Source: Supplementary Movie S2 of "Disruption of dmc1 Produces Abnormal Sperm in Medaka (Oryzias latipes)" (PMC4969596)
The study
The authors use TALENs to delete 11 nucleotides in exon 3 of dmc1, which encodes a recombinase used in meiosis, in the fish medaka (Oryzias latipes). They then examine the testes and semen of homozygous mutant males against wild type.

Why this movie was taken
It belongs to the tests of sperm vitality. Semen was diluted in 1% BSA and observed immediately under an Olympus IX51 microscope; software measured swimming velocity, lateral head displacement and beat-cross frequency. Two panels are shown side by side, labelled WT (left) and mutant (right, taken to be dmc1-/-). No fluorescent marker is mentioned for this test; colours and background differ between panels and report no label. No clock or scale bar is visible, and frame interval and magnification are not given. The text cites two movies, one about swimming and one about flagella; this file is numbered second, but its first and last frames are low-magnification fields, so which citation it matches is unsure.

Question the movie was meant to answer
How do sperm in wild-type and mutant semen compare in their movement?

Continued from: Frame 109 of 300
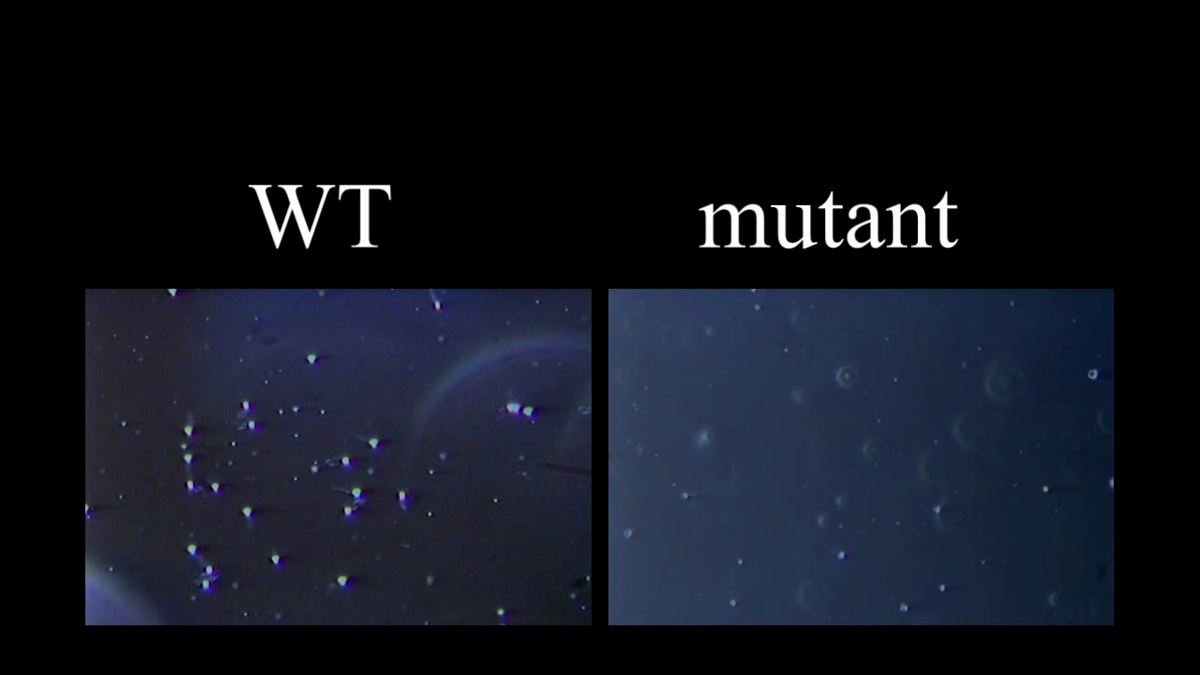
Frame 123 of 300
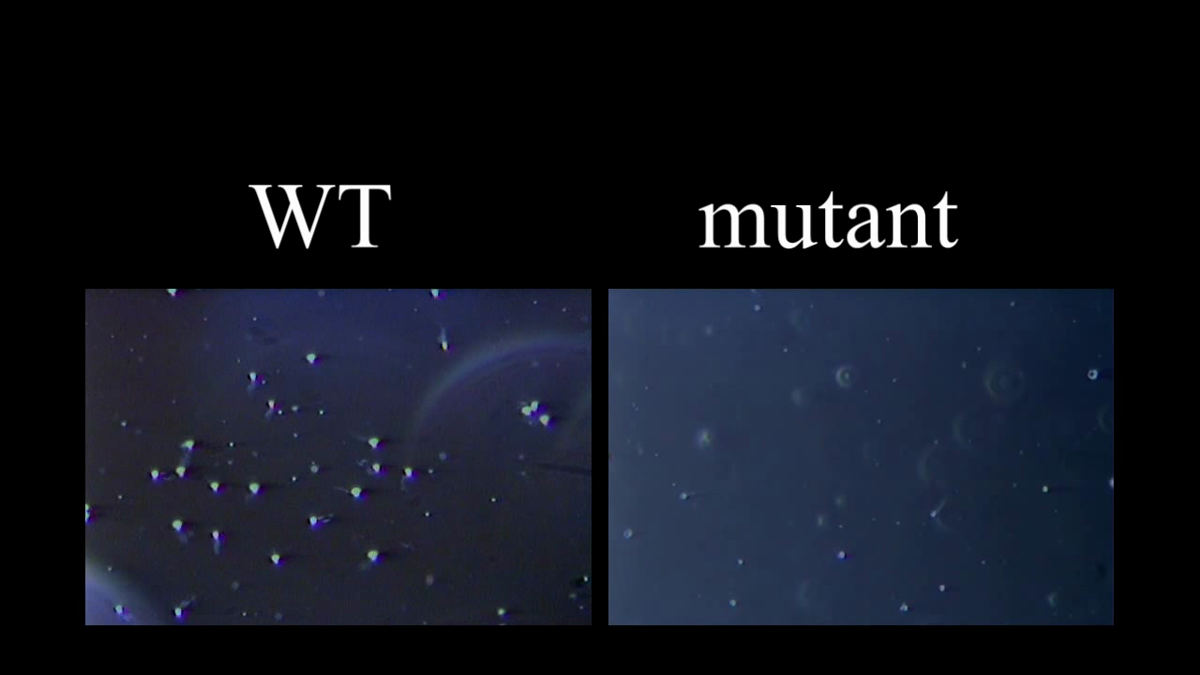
Wild-type sperm still keep their own speed and heading through collisions. Two cells meet nearly head-on, overlap and separate again; the quicker continues at its original pace and the slower at its own, so they most likely passed rather than bounced. Another overlapping pair parts in opposite directions. A swimmer leaves the fixed head with the straight extension, its flagellum trailing, while that head stays put. The circling sperm, heading sideways, swings toward three tiny particles and ends beside them. Its turn begins before it arrives, which favours an uneven beat or guidance by the glass over contact. Active cells cover about two to four head-widths, with no sign of slowing.

In mutant semen the faster tailed cell moves about two-thirds of a wild-type head-width directly away from its projection, which looks longer, partly because a faint out-of-focus ring lies behind it. The slower one advances only slightly and begins to change heading. Neighbouring bodies stay fixed, so feeble flagellar thrust is the better reading.

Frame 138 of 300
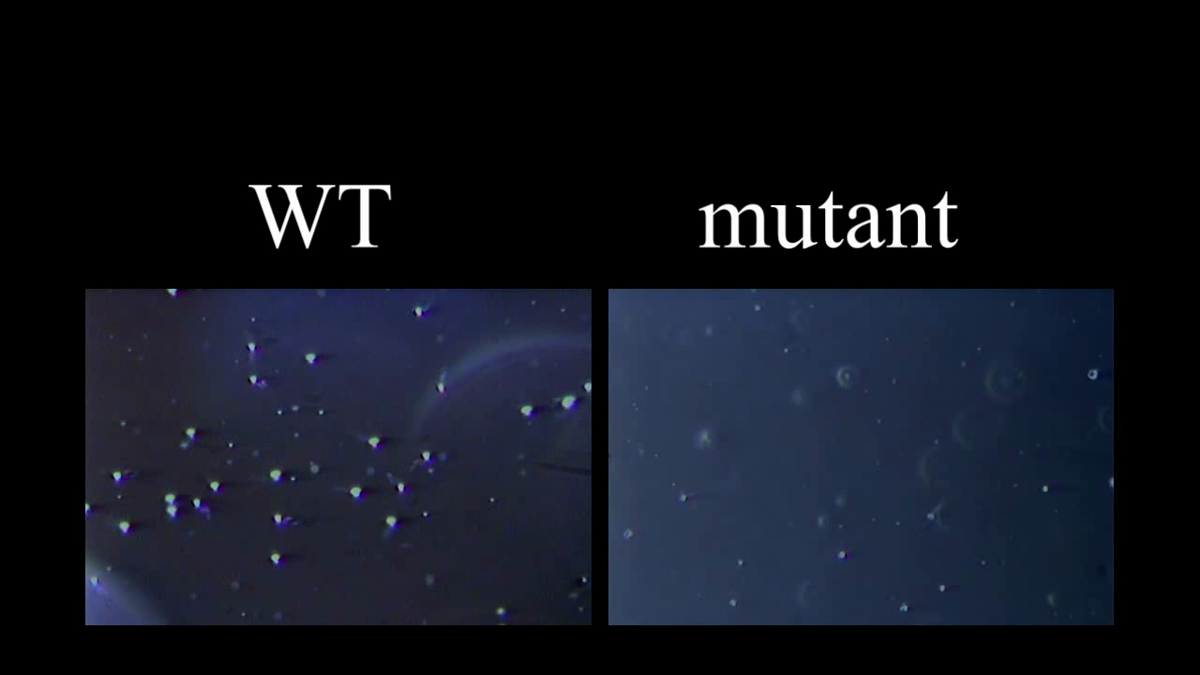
Wild-type sperm sustain turns well after leaving any obstacle. The circling cell leaves the three tiny particles and keeps curving in one direction, its flagellar streak swinging from below the head to directly beside it, while the particles stay put. Another sperm bends the same way in open fluid, whereas a third, near the field's edge, curves in the opposite sense. A shared current could not do this, so each cell probably has its own beat asymmetry, though swimming near the upper or lower glass surface could also set the turning sense.

Encounters still end in separation. Two cells with flagella trailing on opposite sides meet head-on, merge into one image and reappear as two, most likely after passing. A triplet also breaks up as two members swim away and the third stays fixed. Most active cells cover two to four head-widths; one slow cell manages about one.

In mutant semen both tailed cells move more slowly over this stretch, by about a third and a quarter of a wild-type head-width, and the slower one is turning. Behind the faster cell the straight projection now lies across a fixed out-of-focus ring, so its apparent forked shape is not the cell's own.

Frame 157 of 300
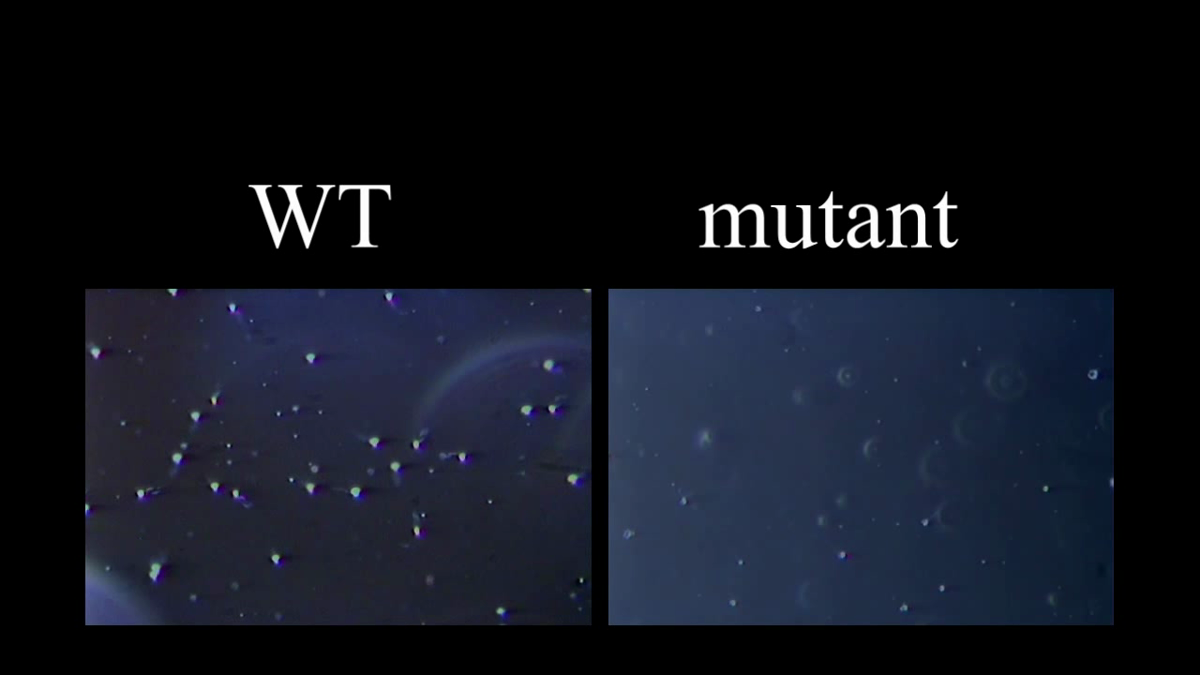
Wild-type flagella drive cells apart, past one another and together again. A touching pair splits in opposite directions, each leaving a flagellar streak in the space between, while a third sperm cuts close behind one of them without losing its heading, its bent flagellum visible at the rear. The other member converges with another swimmer until their heads overlap; earlier meetings suggest a chance crossing rather than binding. The circling sperm completes a second lap, turning the same way as in the first with its flagellum behind it, which supports a lasting beat asymmetry or guidance by the glass. The slow cell creeps about two head-widths, leaving a tiny particle where it was, so its thrust is weak but real.

In mutant semen, the faster tailed cell moves about one wild-type head-width, away from its projection, while close neighbours stay put. The slower one covers about a third and has swung onto a new heading. Independent turning by two cells among fixed neighbours favours feeble flagellar thrust over drift. No mutant cell matches wild-type progress.

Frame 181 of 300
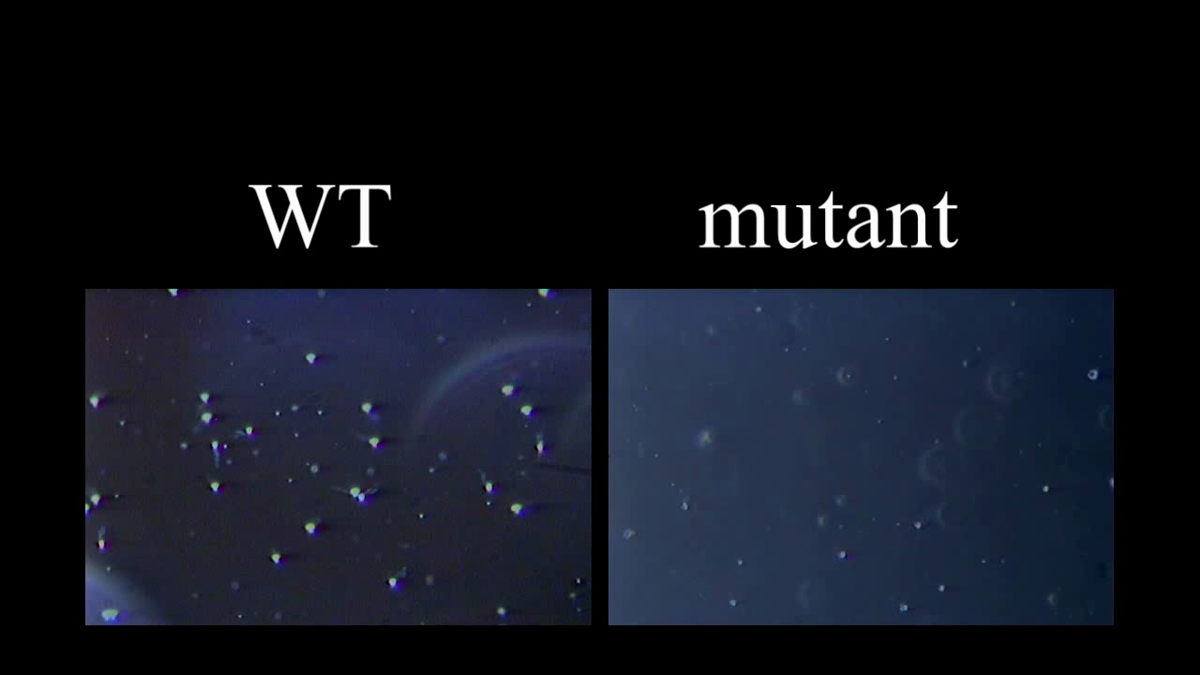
Wild-type sperm turn in opposite senses almost side by side, so each cell's curve is its own and not a shared flow. The circling cell swings from heading toward the lower edge to heading sideways; a second swings from heading sideways to heading up past a fixed head. A third, near the field's edge, turns down. In all three the flagellar streak swings round to stay behind the head, probably reflecting uneven bending or guidance by the glass.

Another sperm swims over a tiny particle and leaves it in place, closing on a slower cell ahead. Two overlapping heads travel together for about seven head-widths without parting, so notes stressing separation were too general; they converged while swimming nearly parallel, so side-by-side swimming is plausible, but attachment or one malformed cell is not excluded. Thrust still shows no clear decline.

In mutant semen, the two tailed cells move about two-thirds to four-fifths of a wild-type head-width on headings roughly a right angle apart, while the bodies around them barely shift. One common current cannot do that, so weak flagellar thrust is now well supported. Neither cell matches wild-type progress.

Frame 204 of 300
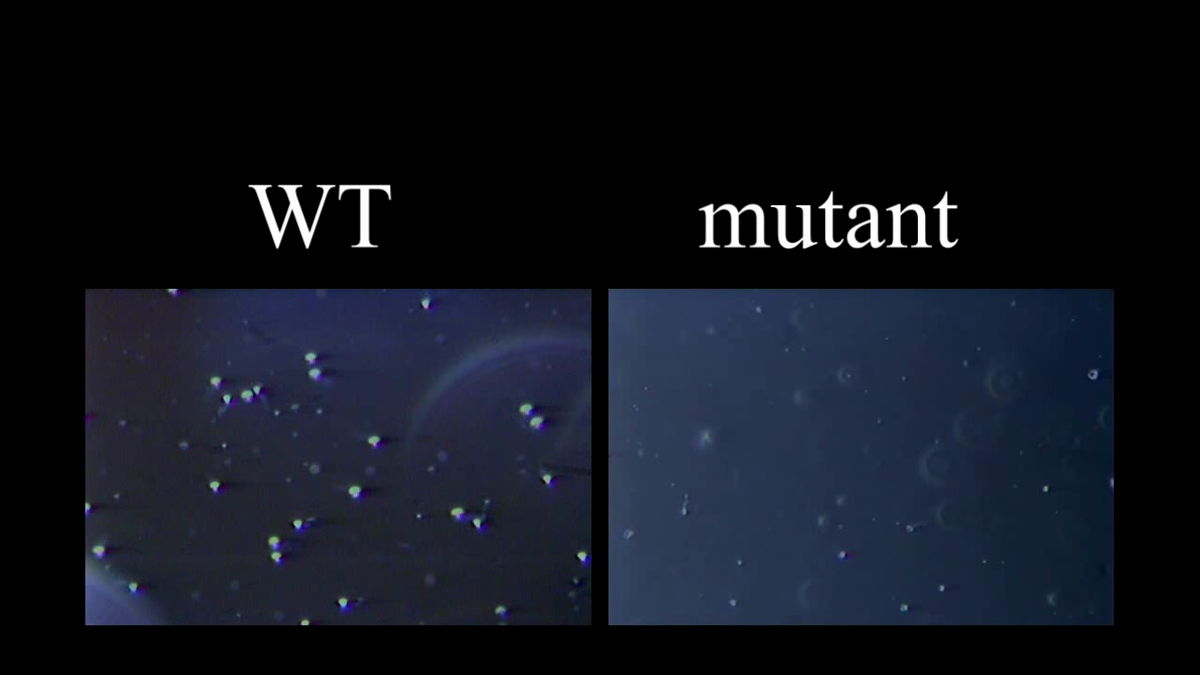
Two mutant cells move like feebly powered sperm, each edging away from its own thin projection. The slower shifts about half a wild-type head-width, and its projection becomes long and distinct with slight bends along it, as expected of a flagellum. The faster moves about twice as far on a different heading, its projection trailing, while nearby bodies stay put. One shared current would not push both directly away from their tails, so weak flagellar thrust gains support. A few tiny particles also wander in different directions, but by much less. Neither mutant cell approaches wild-type progress.

Wild-type sperm still generate strong thrust. One comes down on a fixed head, passes close beneath it and curves off on the other side; uneven bending or interaction with that head could explain the arc. Two others cross and part after covering about four and six to seven head-widths. Four loosely gathered swimmers, the circling one among them, keep separate headings and speeds, the slowest making about two head-widths.

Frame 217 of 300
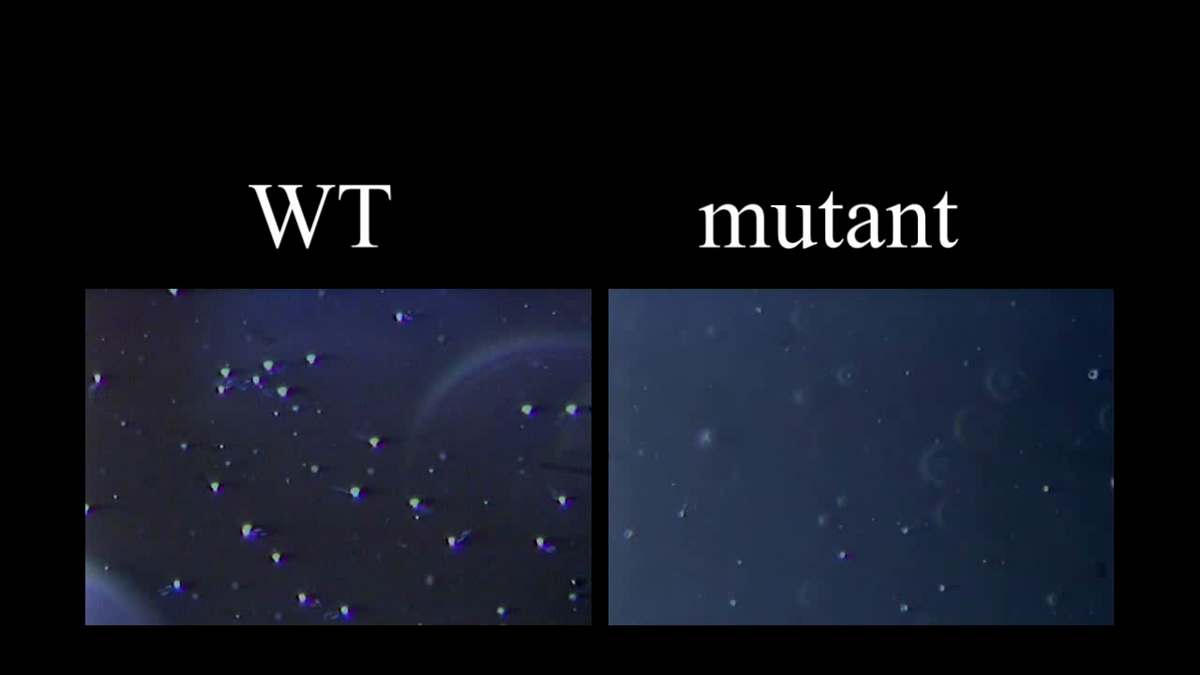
Wild-type flagella still deliver strong thrust, and cells differ in how fast they convert it into travel. Active heads cover about three to four head-widths. One fast swimmer comes up behind a slower cell moving the same way, until their heads merge. This looks like overtaking, and such side-by-side or stacked travel can arise without attachment. Two pairs of cells swimming in opposite directions meet and exchange places, finishing with their flagella trailing toward each other, as expected after passing at slightly different depths. The sperm that arced beneath a fixed head continues away sideways, so contact did not trap it. Another leaves a stationary partner, and near the top one cell turns from downward to sideways, its flagellum swinging behind.

In mutant semen, the two tailed cells keep edging along, each by about a third to half a head-width, while neighbours mostly stay put. The slower one is turning again and its projection turns with it, so it steers as well as advances. Their motility is feeble rather than absent, though the beat itself is not resolved.

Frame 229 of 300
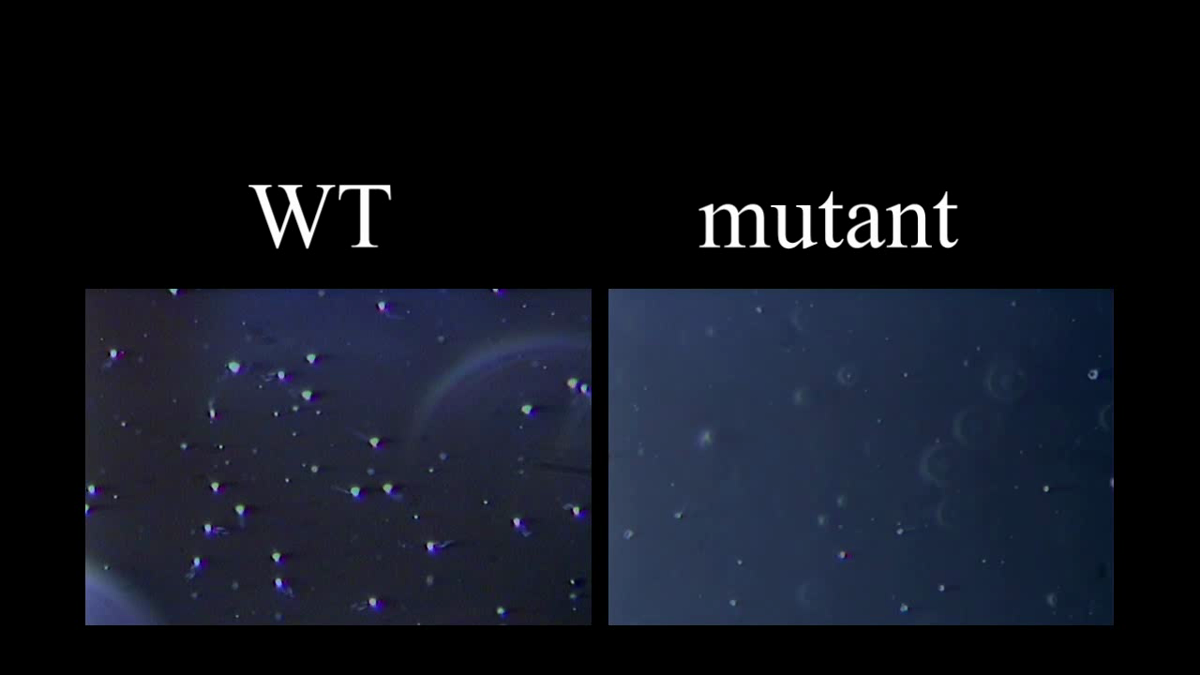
Wild-type sperm separate even after sharing a course, because each is driven by its own flagellum. The two heads that merged in the apparent overtaking soon part: one continues sideways with its flagellum directly behind, while the other turns away at nearly a right angle, its tail swinging below it. That argues against attachment and for chance overlap, perhaps with brief side-by-side swimming. In the loose group nearby, the circling sperm bends away along its arc with its flagellum trailing, now back on the downward heading that closes its third lap. Two cells head off the other way, and two more meet nearly head-on until their heads overlap. Active cells still cover about two to three head-widths, so energy is not visibly limiting.

In mutant semen, the two tailed cells edge about half a head-width, each roughly away from its projection. Their directions are now similar, but only because the slower one has turned; neighbouring bodies stay fixed, so shared drift is not needed to explain it. Feeble thrust remains the better reading.

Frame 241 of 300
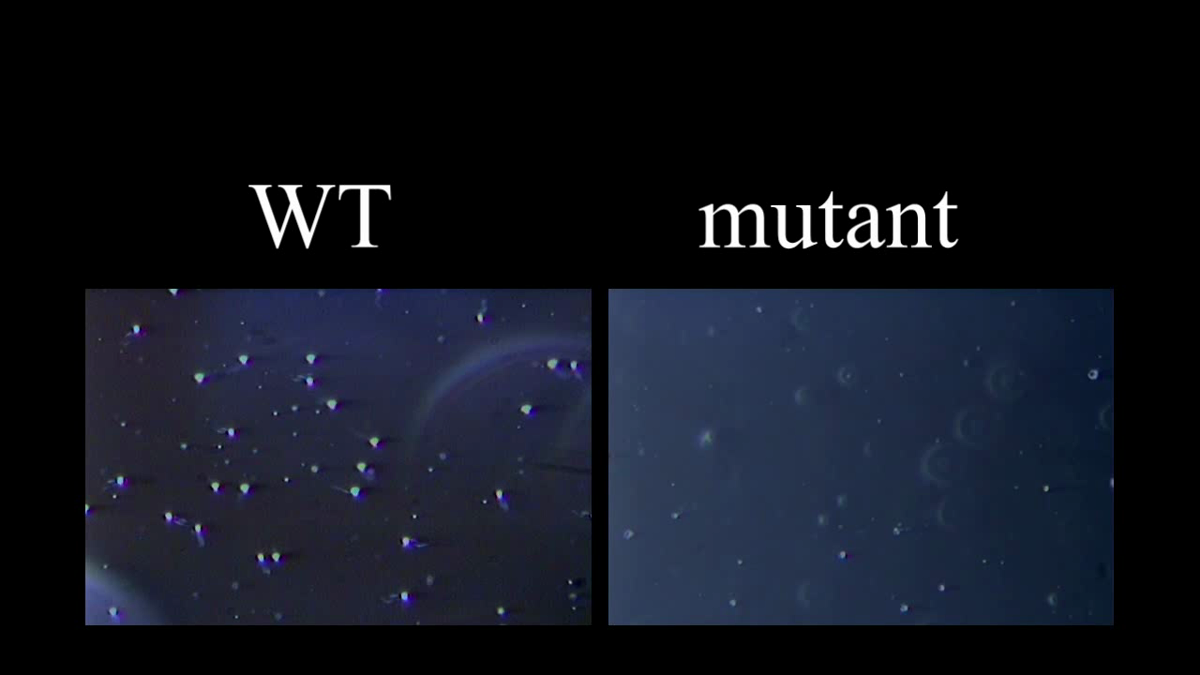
Wild-type sperm keep steering individually, and cells that overlap still come apart. The pair that met nearly head-on separates in opposite directions, with their flagella stretched back toward each other in the gap between them, as expected if they slid past at slightly different depths. The circling sperm swings from downward to sideways in open fluid, its flagellum moving round to stay behind it, which again fits an uneven beat or guidance by the glass.

Two swimmers curve close around fixed heads: one rounds the side of its neighbour and ends beside it, the other passes over the top of a second head. Neither fixed head is displaced. Most active cells cover about two to three head-widths, so thrust is still not visibly fading.

In mutant semen, both tailed cells keep creeping at close to their usual pace, the faster by about half a head-width and the slower by about a third. Their thrust is weak but continuous over this stretch, with no clear pause in either cell.

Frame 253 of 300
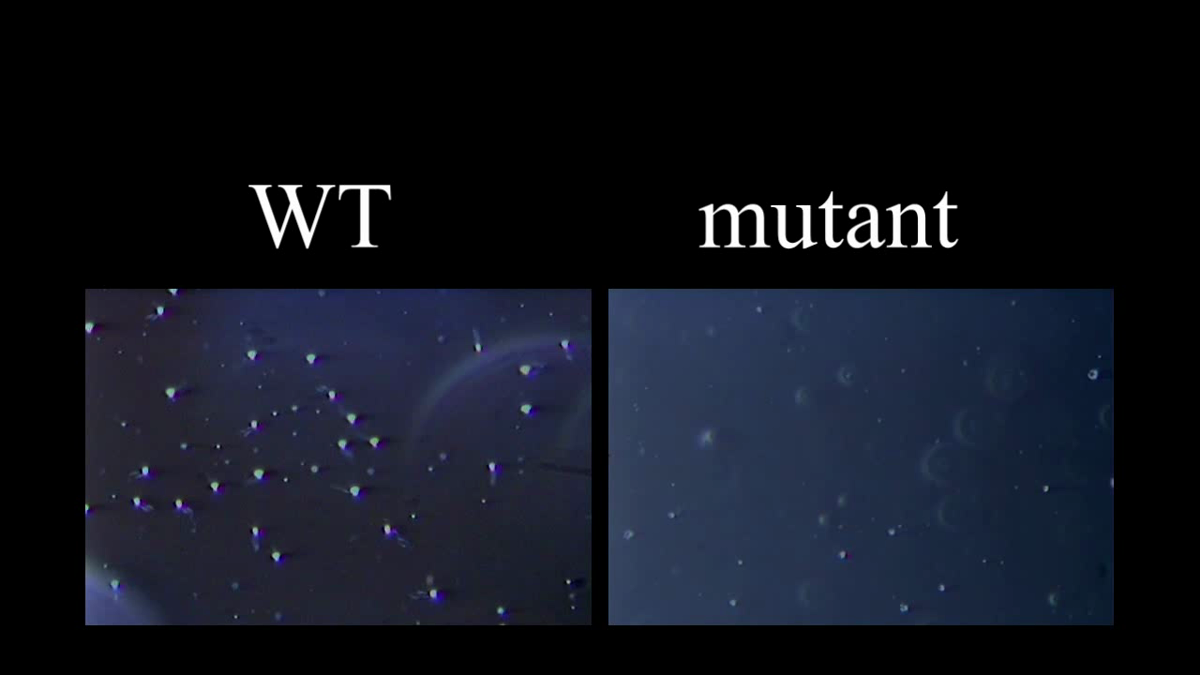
Wild-type sperm keep converting flagellar beating into travel at very different rates. Of the two cells that had just passed head-on, one covers about three head-widths while the other manages only about one, so cells in the same fluid still differ in thrust. A sperm drops away from a fixed head, bending its course as its flagellum swings behind it, and ends trailing another on a nearly parallel heading. Elsewhere, one cell turns sideways behind another; shared headings like these could be chance or weak hydrodynamic alignment. Several swimmers leave stationary neighbours, and a close pair splits, with no sign of lasting attachment. Most active cells cover two to three head-widths, so thrust remains strong.

In mutant semen, the faster tailed cell shifts roughly half a head-width and the slower about a third, the same ranking and nearly the same pace as before. Both move in a similar direction, but most neighbours stay put, so steady feeble thrust explains this better than local drift.

